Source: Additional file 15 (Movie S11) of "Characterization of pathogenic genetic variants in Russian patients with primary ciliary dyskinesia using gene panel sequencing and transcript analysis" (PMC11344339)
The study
The authors examine 21 Russian families diagnosed with primary ciliary dyskinesia, a disorder of motile cilia. They sequence a gene panel, analyse transcripts, and film respiratory ciliated cells by high-speed video microscopy.

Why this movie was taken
It is one of a set with one movie per proband. It shows ciliated respiratory epithelial cells from patient PCD-#11 II1, a 38-year-old woman homozygous for the frameshift variant c.198_200delinsCC in CFAP300, a gene needed for dynein arm preassembly and transport. Cells were brushed from the airway (nasal or bronchial is not stated for this patient), suspended in saline and placed under a coverslip. Phase contrast, 40x objective, no fluorescent marker; single panel. Recorded at 124 frames per second; files were analysed in slow motion, but the playback rate of this file is not stated. Cilia were filmed from the top and from the side; which view this is is not stated. No clock or scale bar.

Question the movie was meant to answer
Do the cilia of this patient's cells move, and if so, how?

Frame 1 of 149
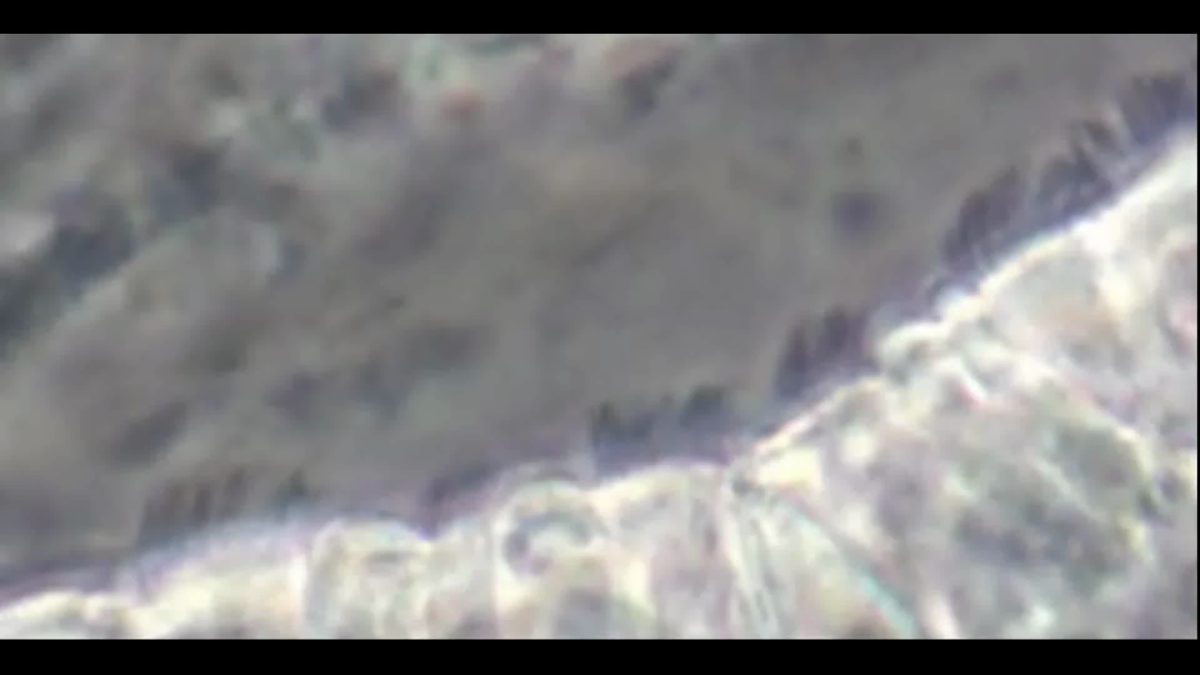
A strip of airway epithelium, seen in profile, carries its motile cilia on the apical surface. The columnar cells stand side by side with phase-bright bodies, and dark tufts of cilia project from their free edge into the saline; out-of-focus material, probably other cells or mucus, lies across the fluid gap.

Each motile cilium normally has nine doublet microtubules around a central pair. Outer and inner dynein arms use ATP to slide neighbouring doublets, and the axoneme converts that sliding into a fast power stroke and a curved recovery stroke, typically around ten per second, which moves mucus. The arms are preassembled in the cytoplasm and then carried into the cilium, and CFAP300 is needed for this supply. Three other patients with this same frameshift lacked both arm types, and the cilia of the two filmed fresh were immotile [PMC12347484]. The effect is not perfectly uniform: of three Finnish homozygotes, two had static or nearly static cilia and one a stiff, unsynchronised beat [PMC9561811]. Stillness is therefore likely here but not certain, and the movie tests it.

The cells have built cilia: the tufts are patchy along the edge, but individual shafts are upright and fairly straight where they can be resolved. That fits a defect in the motor rather than in growing the axoneme. One frame cannot separate stillness from a beat caught mid-stroke, so motility remains open.

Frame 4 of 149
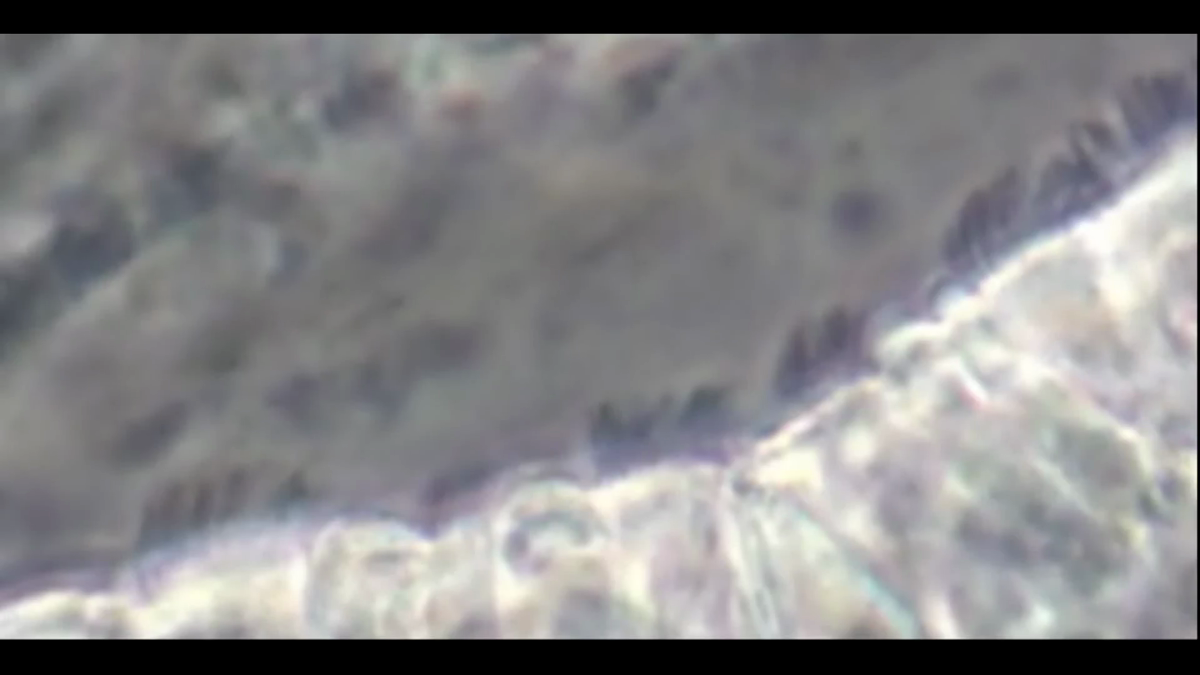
The cilia hold their positions: along the whole apical edge, each tuft keeps the same tilt, spacing and tip outline through these four frames, with no bend travelling along any shaft that can be resolved. If each file frame is one camera frame, the interval is about 24 ms, roughly a quarter of a normal 10 Hz cycle. That is enough for much of a power stroke, and because beating cells are rarely all at the same phase, at least some tufts should have swept visibly. None did.

This favours axonemes without working dynein arms, where doublets do not slide and the shaft rests in its passive shape, as expected from CFAP300 loss. The small round body in the saline near the cilia also stays put, but it may be stuck to the glass, so it says little about whether the cilia drive flow. The interval is still too short to exclude slow or intermittent beating.

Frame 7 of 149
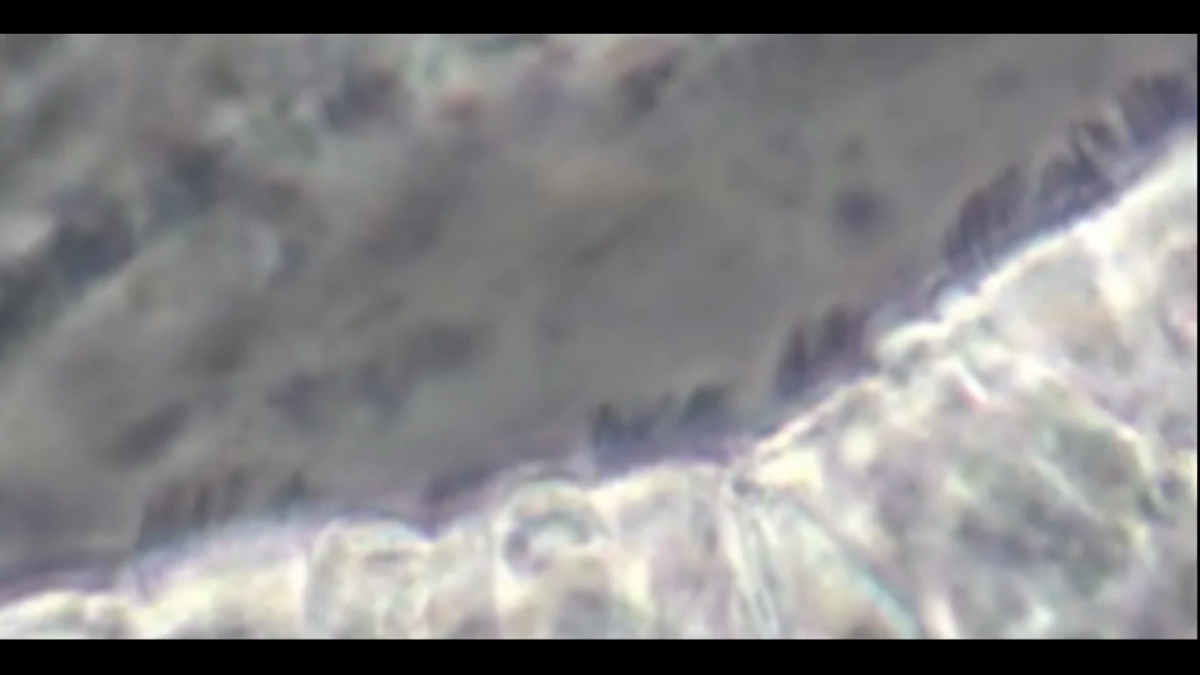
The cilia still do not beat: every tuft along the apical edge keeps its tilt and tip outline, and even the tips, where bending would show most, do not flicker. If file frames match camera frames, observation since the start now spans about 48 ms, roughly half a 10 Hz cycle. A cilium beating at that rate should have moved to an opposite phase by now.

The quiet tips also weaken the case for a stiff, low-amplitude beat, which in other PCD genotypes can persist when only some dynein arms are lost. Complete stillness fits loss of both arm types better, as CFAP300 deficiency predicts, although the movie cannot show the arms themselves. Cells that ran out of ATP or were injured by brushing could look the same, and the small rounded bulges on the apical border could be blebs from such injury. Slow or occasional beating remains possible.

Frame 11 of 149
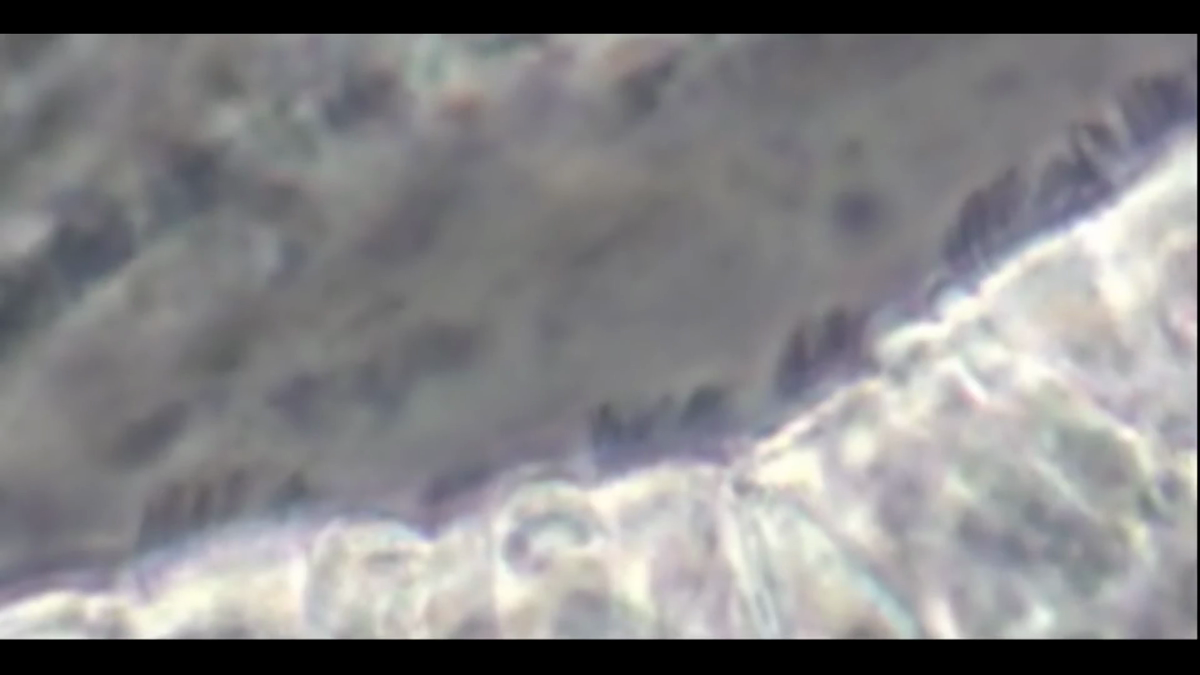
The cilia remain at rest: in every tuft, including the short group above the rounded cell, shafts keep the same lean and tips the same outline through each frame of this interval. If file frames match camera frames, the watch now spans about 80 ms, most of a 10 Hz cycle, so an ordinary beat would have shown both its fast power stroke and much of its slower recovery stroke. Neither appears in any cell along the edge. That neighbouring cells are all still makes a chance pause in one cell a poor explanation, and points to a shared cause: probably the missing dynein arms predicted by the genotype, though damage to the whole strip during sampling would also be shared.

Very slow beating is not yet excluded.

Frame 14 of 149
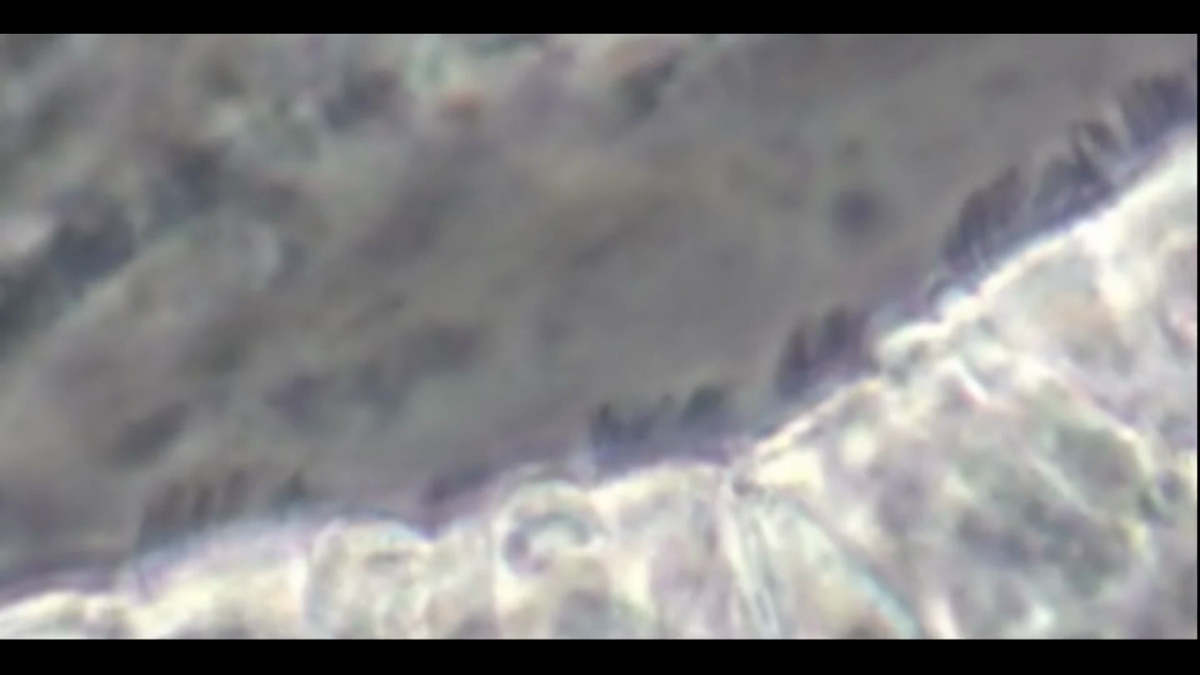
The cilia stay motionless, and if file frames match camera frames, the watch now covers about 105 ms, one full 10 Hz cycle. A beating cilium could return to its starting pose after that time, but the shafts hold the same pose in every intermediate frame too, so a completed beat is not hidden between matching endpoints. A normal-rate beat is now very unlikely in the resolved tufts.

Even the densest tufts, on the cells beside the rounded apical bulge, show no bend starting at the base or reaching the tips. Some shafts there lean across one another and keep that arrangement, as passive axonemes would if no dynein were sliding their doublets. This is what loss of CFAP300-dependent arm supply predicts, but the same stillness could come from exhausted or damaged cells. A beat of only a few hertz, or a long pause, still needs a longer watch.

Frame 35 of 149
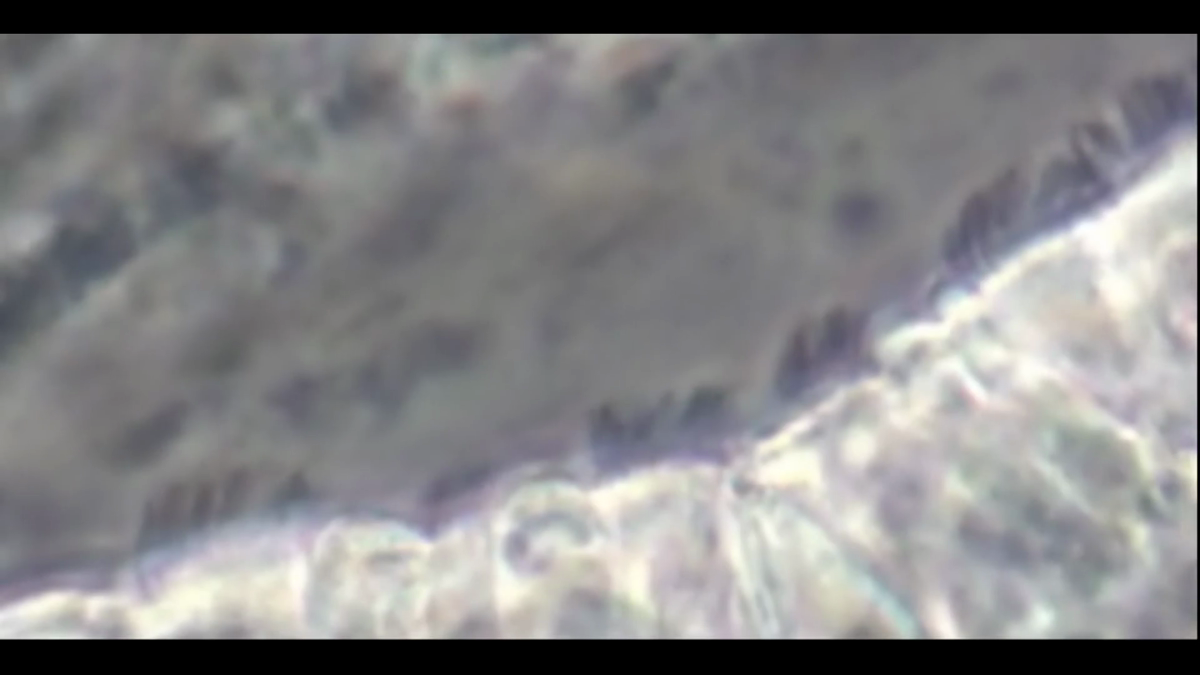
The cilia remain immotile, and this longer interval reaches the slower beats that earlier notes left open. If file frames match camera frames, about 170 ms has passed since the last note and 275 ms since the start. That is long enough for nearly three cycles at 10 Hz, or one at 4 Hz, yet the tufts keep the same lean and tip outline in every frame compared.

The strip does shift very slightly, by about 1% of a cilium's length, but cell bodies, tufts and the material out in the saline all shift together. That pattern fits vibration of the stage or camera rather than cilia tugging on the tissue, and the tufts do not move on their own cells.

The likeliest explanation is still axonemes that lack the dynein arms needed to slide their doublets, as CFAP300 loss predicts. Beating below about 3 Hz, rare twitches and cell damage from sampling are not excluded.

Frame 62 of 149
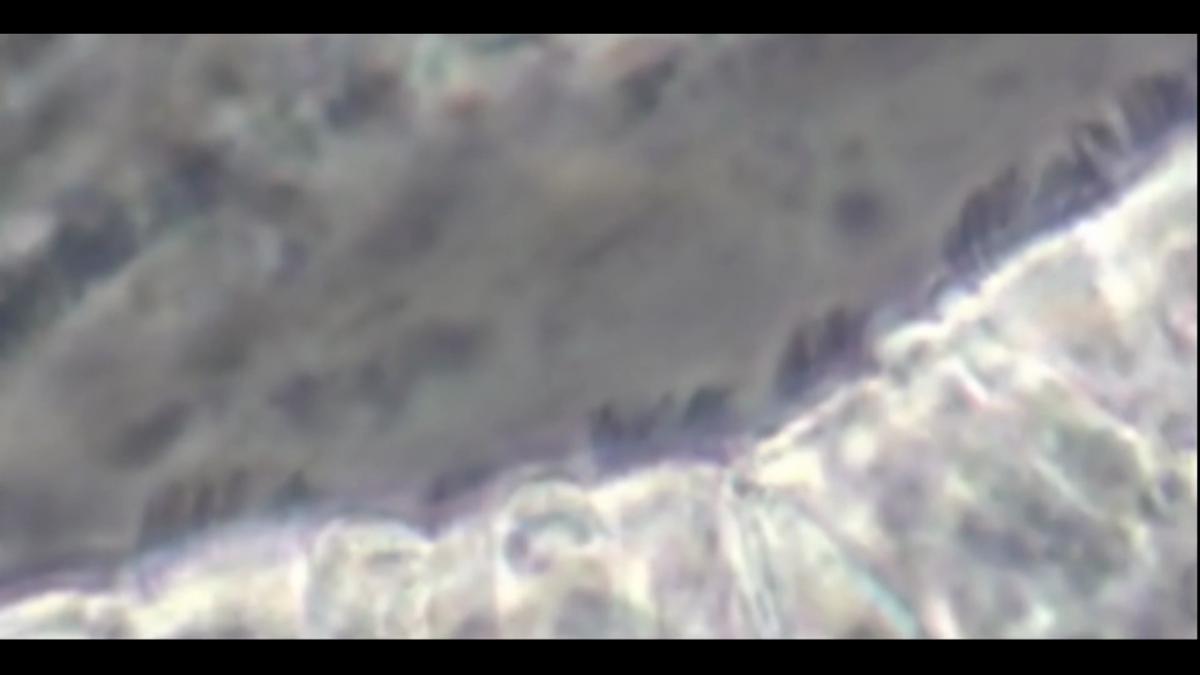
The cilia remain immotile: in every resolvable tuft, the shafts keep the same lean and the tips the same outline relative to their own cells. If file frames match camera frames, 218 ms has passed since the last note and about 490 ms since the start, enough for one full cycle at about 2 Hz. Sustained slow beating, which some partly defective axonemes retain, is therefore now unlikely. The whole view sways more strongly here, by 2 to 3% of a cilium's length at roughly 8 to 10 Hz, a rate that could be mistaken for beating; because cell bodies and distant material sway equally, it is probably vibration.

The resting shape offers only a weak clue to the cause. In other cilia and flagella, sudden ATP loss can lock dyneins onto the doublets and freeze shafts in bent, mid-beat poses. Here most resolvable shafts are fairly straight, although some in the dense tufts lean across one another, so passive axonemes without arms seem somewhat more probable than arrested beating. Cells that lost ATP gradually could also relax into this shape, so the stillness supports the predicted CFAP300 defect without proving it.

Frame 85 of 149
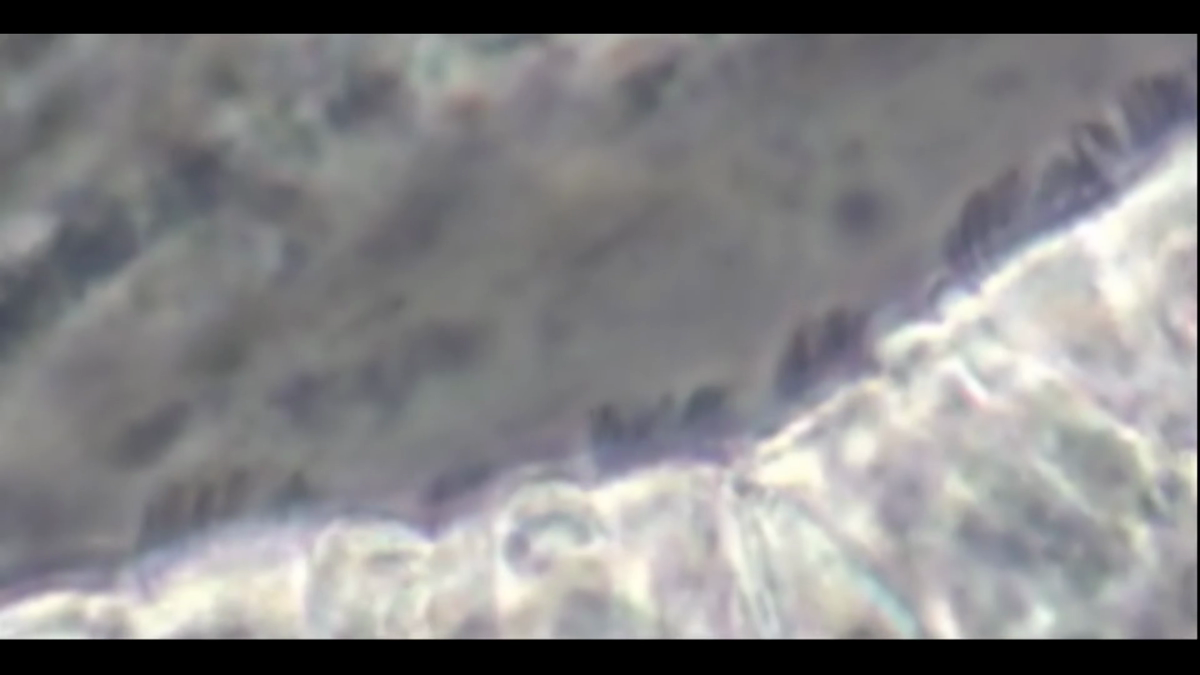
The cilia remain immotile: the two dense tufts beyond the rounded apical bulge hold the same tips and gaps between shafts throughout, swaying only together with their cell bodies. If file frames match camera frames, another 185 ms has passed, for about 680 ms in total. No twitch appears in these tufts, though rarer twitches could still be missed.

The lack of even a passive tremble is expected. An intact axoneme is stiff enough that thermal bending over a few micrometres should be far below what this optics resolves, so it cannot distinguish relaxed shafts from rigor. Nor does the resting shape settle that question, because in the farther tuft some shafts converge at their tips. Missing dynein arms remain the likeliest cause mainly because of the CFAP300 genotype.

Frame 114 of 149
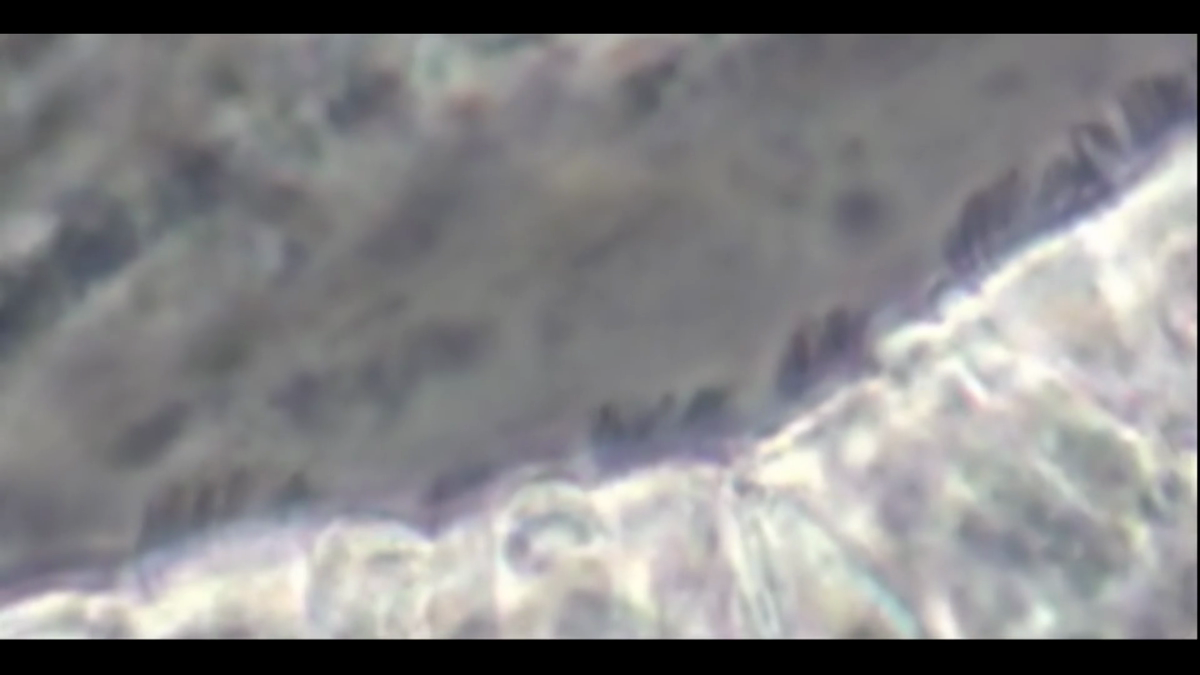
The cilia still do not beat: the dense tufts beyond the rounded apical bulge keep their converging tips and the gaps between shafts. One short tuft between the ring-containing rounded cell and that bulge does shift, leaning toward the bulge by 1 to 2% of a cilium's length over roughly 100 ms, its tips a little more than its base. It makes no return stroke within this interval, and the out-of-focus material in the saline creeps the same way, so the tuft was probably moved passively, by fluid or by attached mucus, or blurred material drifted over it. A feeble twitch cannot be excluded. If file frames match camera frames, another 235 ms has passed, for about 910 ms in total.

The variant removes a net one base and changes the protein from codon 67, with a stop about ten codons later, so little CFAP300 should be left to supply either arm type. In other homozygotes, cilia were mostly static but some kept weak residual movement, and one patient a stiff beat [PMC9561811], so the stillness seen here fits the genotype without being guaranteed by it. Cilia like these could not propel mucus, and clearance would depend largely on cough. The movie cannot show the protein or the arms, and sampling damage remains an alternative.

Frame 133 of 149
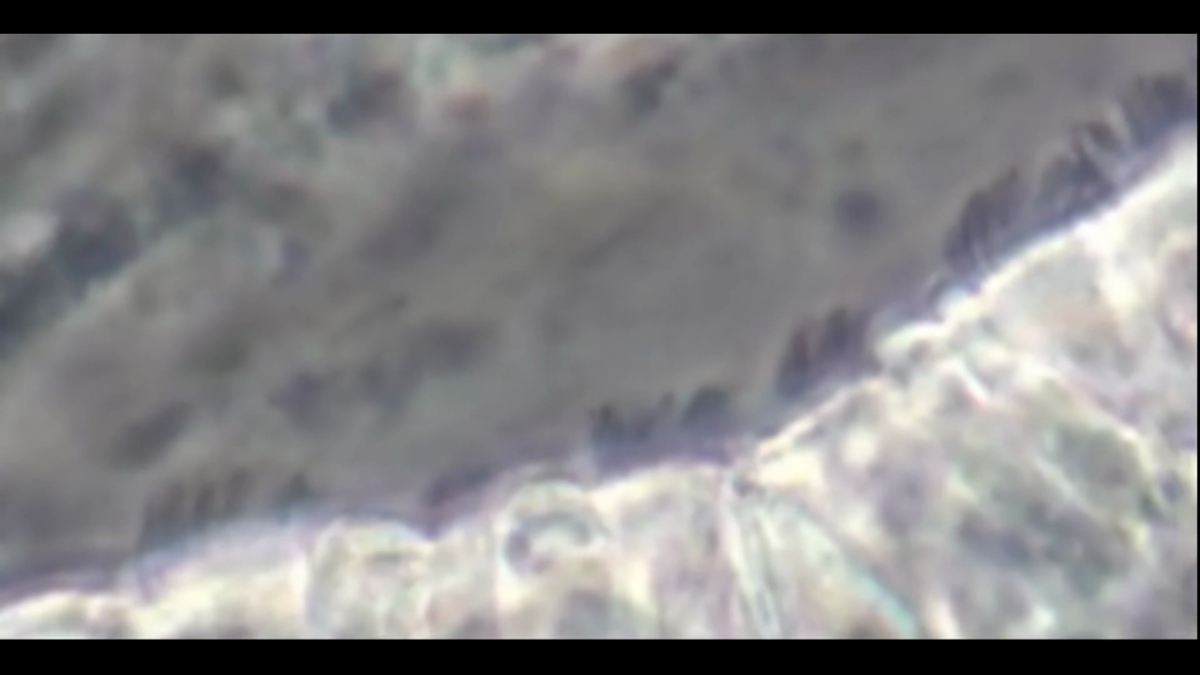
The cilia remain immotile: the dense tufts beyond the apical bulge keep their converging tips and the gaps between shafts, and the shorter tufts nearer the rounded cell hold their lean. If file frames match camera frames, another 153 ms has passed, for about 1.07 s in total, long enough for one cycle at 1 Hz. No stroke appears, so sustained beating at any ordinary rate is effectively ruled out in the resolved tufts, as expected if CFAP300 loss leaves the axonemes without dynein arms.

Cell health remains the main uncertainty. The small rounded bulges on the apical border do not grow or retract, but they could still be blebs from brushing injury, because a bleb could look static over one second. Repeat sampling or cultured cells would separate injury from an inherited defect: cultured cells from other patients with this variant did not beat, or kept only minimal movement [PMC12347484]. Staining for arm proteins would test the mechanism directly.

